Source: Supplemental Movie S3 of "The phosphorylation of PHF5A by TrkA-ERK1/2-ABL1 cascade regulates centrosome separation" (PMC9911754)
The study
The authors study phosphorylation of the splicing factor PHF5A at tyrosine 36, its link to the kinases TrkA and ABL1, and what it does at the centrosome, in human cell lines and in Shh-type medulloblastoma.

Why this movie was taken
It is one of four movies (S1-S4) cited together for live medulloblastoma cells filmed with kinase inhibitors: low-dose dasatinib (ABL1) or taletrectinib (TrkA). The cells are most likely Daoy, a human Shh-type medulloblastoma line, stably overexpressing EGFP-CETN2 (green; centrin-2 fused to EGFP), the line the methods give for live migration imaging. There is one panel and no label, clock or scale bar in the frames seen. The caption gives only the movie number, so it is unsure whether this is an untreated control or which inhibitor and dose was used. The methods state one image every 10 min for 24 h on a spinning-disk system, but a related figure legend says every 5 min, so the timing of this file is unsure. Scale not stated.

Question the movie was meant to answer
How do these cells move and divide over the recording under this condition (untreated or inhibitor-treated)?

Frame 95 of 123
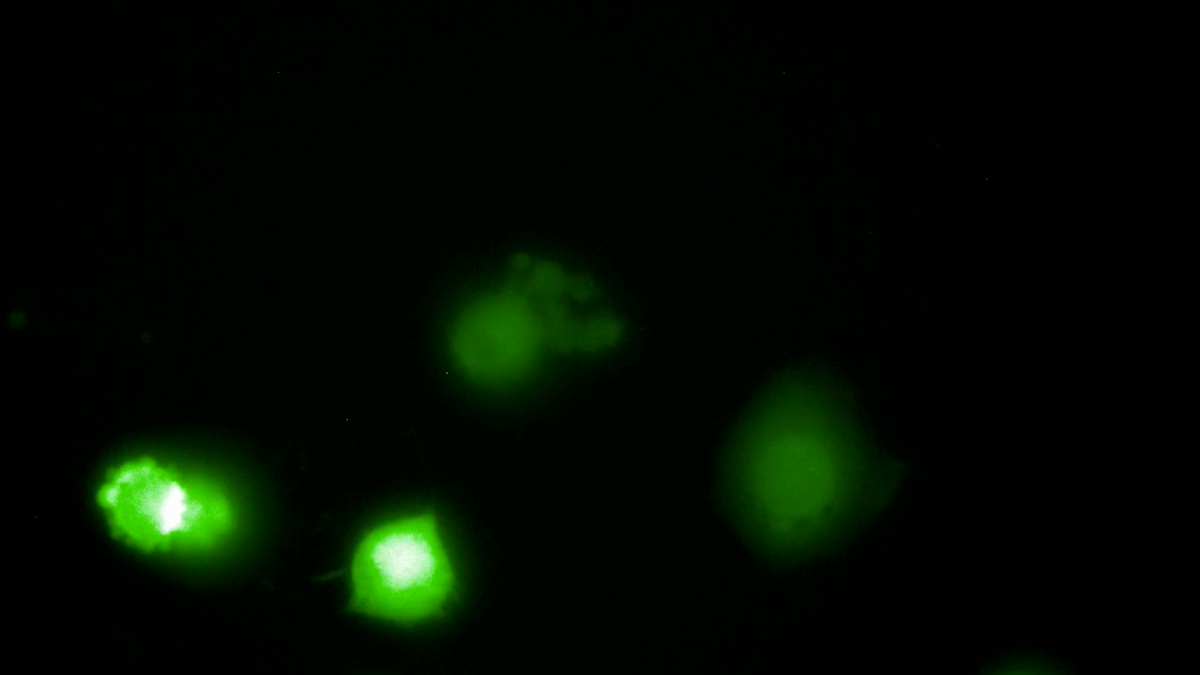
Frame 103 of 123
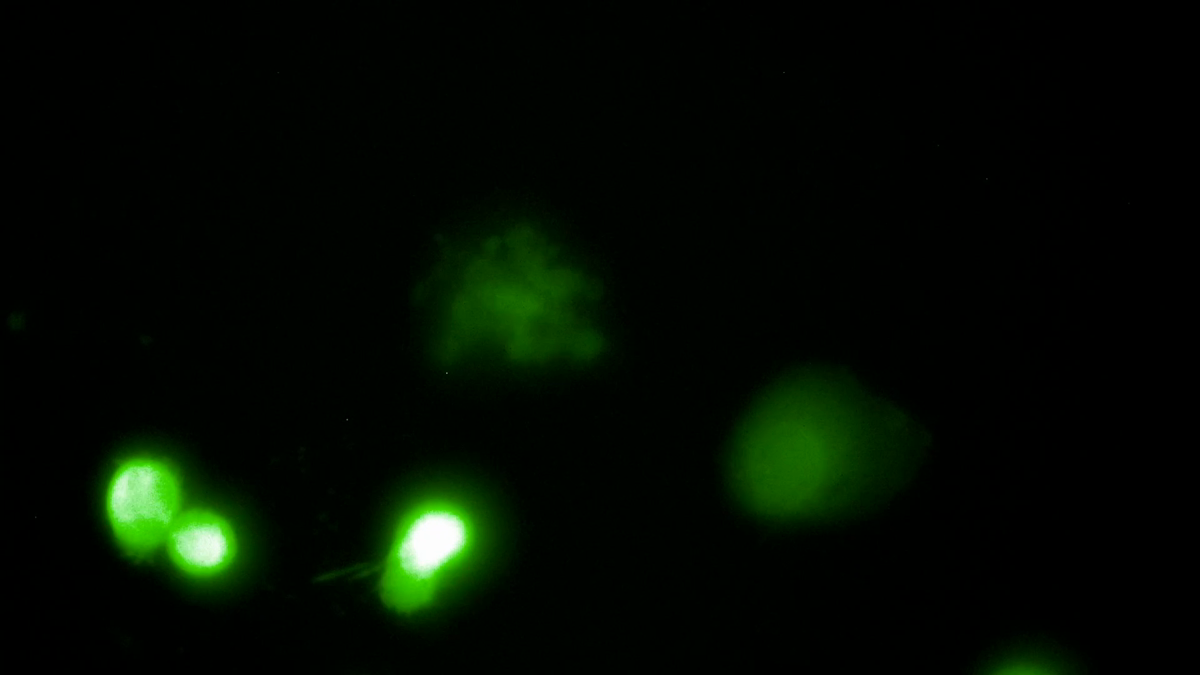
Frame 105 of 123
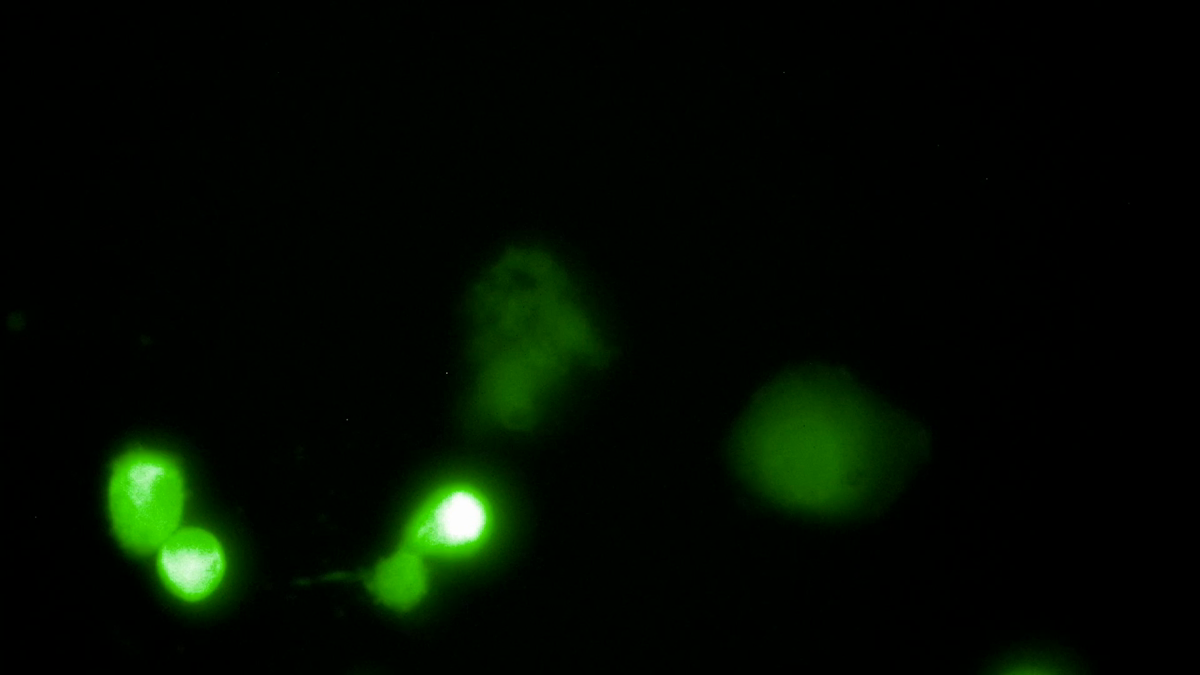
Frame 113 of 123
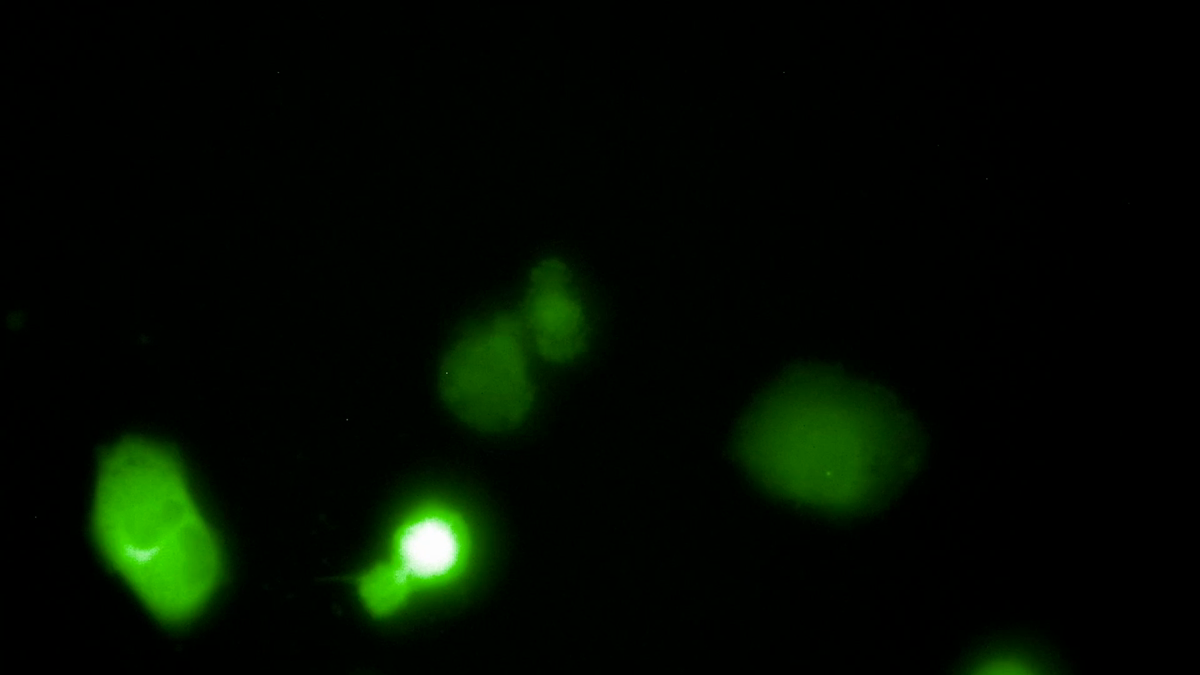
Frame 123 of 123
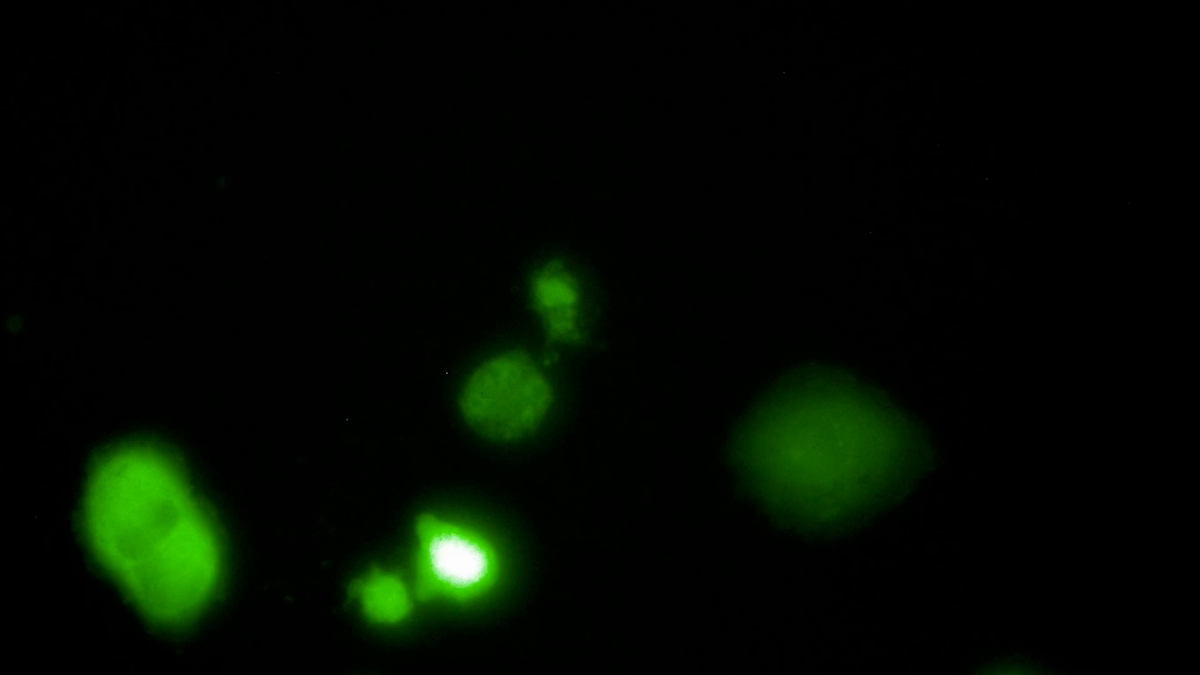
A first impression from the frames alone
Contracting cell appears to leave behind an anchored piece of cytoplasm. Seen: after ragged contraction at 94-95, bright mass moves to one end, a neck forms by 105, the body settles back by 109-113, then a gap opens at 116 and the lobe stays compact and fluorescent to 123. Established: motile cells can tear off tails when adhesion outlasts contraction. Inference: the lobe retains its reporter, so it probably resealed, forming an enucleate fragment. Very unequal cytokinesis is the rival because the body's nucleus is saturated.

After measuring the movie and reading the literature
Contracting tumour cell pinches off a cytoplasmic lobe
In one drug-treated brain-tumour cell, the cell rounds up and a small lobe stuck to the dish becomes visibly separate from it; whether the lobe lacks a nucleus was not tested, but one other cell in a second movie left a similar piece behind and then divided without it.

What is missing comes first: no DNA or membrane label, no bleaching and no contractility block exist for this one-channel movie, so nucleus, resealing and cause are untested. The count is one cell and one event here, with one analogue in another movie.

The movie shows medulloblastoma cells in 25 nM dasatinib, an ABL1 inhibitor, according to the supplementary legends. One triangular cell, smooth until frame 93, turns ragged at 94 and rounds up at 95, leaving straight fibres on the dish. Its mass gathers at the upper end, a neck forms at 104-105, the body sinks back toward the lobe at 109-113, and from 116 a gap separates them. The lobe roughly keeps its place and its fluorescence to the end. The first reader's description is right.

The gap is real within the limits of blur. At 113-115 no brightness threshold split the two parts; from 116 they split. The gap is dimmer than the summed glow of both would be, although it is brighter than the body's halo alone. A fine tether would be invisible. Every fifth image roughly repeats the one before, so the separated state rests on six unique images.

The lobe is probably enucleate: it holds at most about 11-15% of the displayed signal and is smaller than the mother's interphase nucleus, which earlier lay toward the end that became the body. The saturated body and possible mitotic condensation weaken this.

The strongest support is elsewhere. In S2 (5 nM dasatinib) one tail lobe separates and sits alone across dark background while its parent rounds and divides into two daughters. There the nucleus is evidently with the parent. That piece came from slow tail loss, shrank, and later brightened beside a daughter, so it does not prove the S3 case.

The main rival is very unequal or failed division. Rounding on retraction fibres is how dividing cells look, and a bright spot lies at the neck at 110-113. In the DMSO movie a two-lobed cell of unequal apparent size became two spread cells. The lobe's dimness and failure to respread count against this, but few frames remain. Stress is the second rival, since another cell in this field breaks into blebs.

The two figures cited with these movies, Fig. 7 and Fig. S6, and the text read show no fragments. The nearest paper opened reports enucleate tumour-cell fragments under flow; smaller vesicles on retraction fibres are well described. Only the setting is left as new. One field per condition cannot link it to the drug. I judge it a plausible new case of a known kind, of modest interest.

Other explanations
1. Very unequal or failed cytokinesis (about 25%). For: rounding with retraction fibres at 95-104 is typical of mitosis; a neck follows after about 8 unique intervals; a bright spot sits at the neck at 110-113; in S1 a rounded cell gave two lobes of unequal apparent size that then spread as two cells. Mitotic condensation would also weaken the lobe-versus-nucleus size argument. Against: lobe at most about 11-15% of signal, dim and flat, no respreading by 123; the left cell in this movie and S2 cells divided into two bright lobes. A DNA label is needed and absent.
2. Dying or light-stressed cell shedding a large bleb (about 15%). For: ragged blebbing at 94; the middle cell fragments into blebs in the same field (supplied frames 70-123); the cell stays shrunken and bright. Against: the lobe is a basal adherent patch, not a ballooning bleb, and the body re-forms a pointed corner at 115-123. Stress could also cause the contraction, so this overlaps the best explanation.
3. Still joined by a thin tube, or to be pulled back after the movie ends (about 5% as a full explanation; a tube cannot be excluded). Blur would hide a fine tether; in S2 a daughter's thread reaches the fragment near 201 and they touch again late.
4. Display or focus artefact (under 2%): the lobe persists with steady brightness over unique frames.

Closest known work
Nearest opened: PMC12376581, passages read: cancer cells shed nucleus-free fragments of 1-11 um ("shearosomes"), most cells staying viable. Same: a large enucleate tumour-cell fragment with a surviving cell. Differs: shear in capillary-sized channels, not contraction on a dish. What is left as new is only the setting: 1 probable event in an adherent Daoy cell under dasatinib, plus 1 analogue.
PMC11473597, passages read: migrasomes and retractosomes left on retraction fibres. Same: adhesion-dependent material left behind. Differs: 0.5-3 um and 50-250 nm vesicles on fibres, while this lobe is over half a nuclear diameter and comes from the cell base.
PMC4848558, abstract opening only: RhoA/RhoB loss severely impairs tail retraction in macrophages. Same: stuck rear. Differs: its opening does not mention an enucleate piece.
PMC12341899, abstract opening only: migration of enucleated cells; how they were enucleated was not read.
That motile cells can tear off tails is recalled, not tested by a paper I read. Eight searches found no paper on fragment shedding in Daoy cells or under dasatinib; they cover titles and abstracts only.

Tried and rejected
Nucleus search in the lobe by inner contrast (sd/mean 0.10-0.15) was uninformative: no positive control was run. A first neck-versus-halo test left out the lobe's own blur and suggested a bridge (join level 140-164 against body halo 37-59); adding both halos removed that evidence, but the summed-halo model is rough and does not prove a break. Lobe area before 116 varies from 1,090 to 3,158 px because the watershed cut moves, so no trend is claimed. A first script failed on an import. In S2 the fragment's mean rises from about 40 to 80 at 221-245, with area near 2,600-3,200 px and integrated signal rising from about 126 k to 212 k; this could be rounding, refocus, glow or transfer from the nearby daughter and goes against a simple inert piece. S1 dark-banded and two-lobed cells were judged lamella folds and a division, not shed pieces. S4 blobs at 165-209 looked like debris or blebs of a damaged cell.

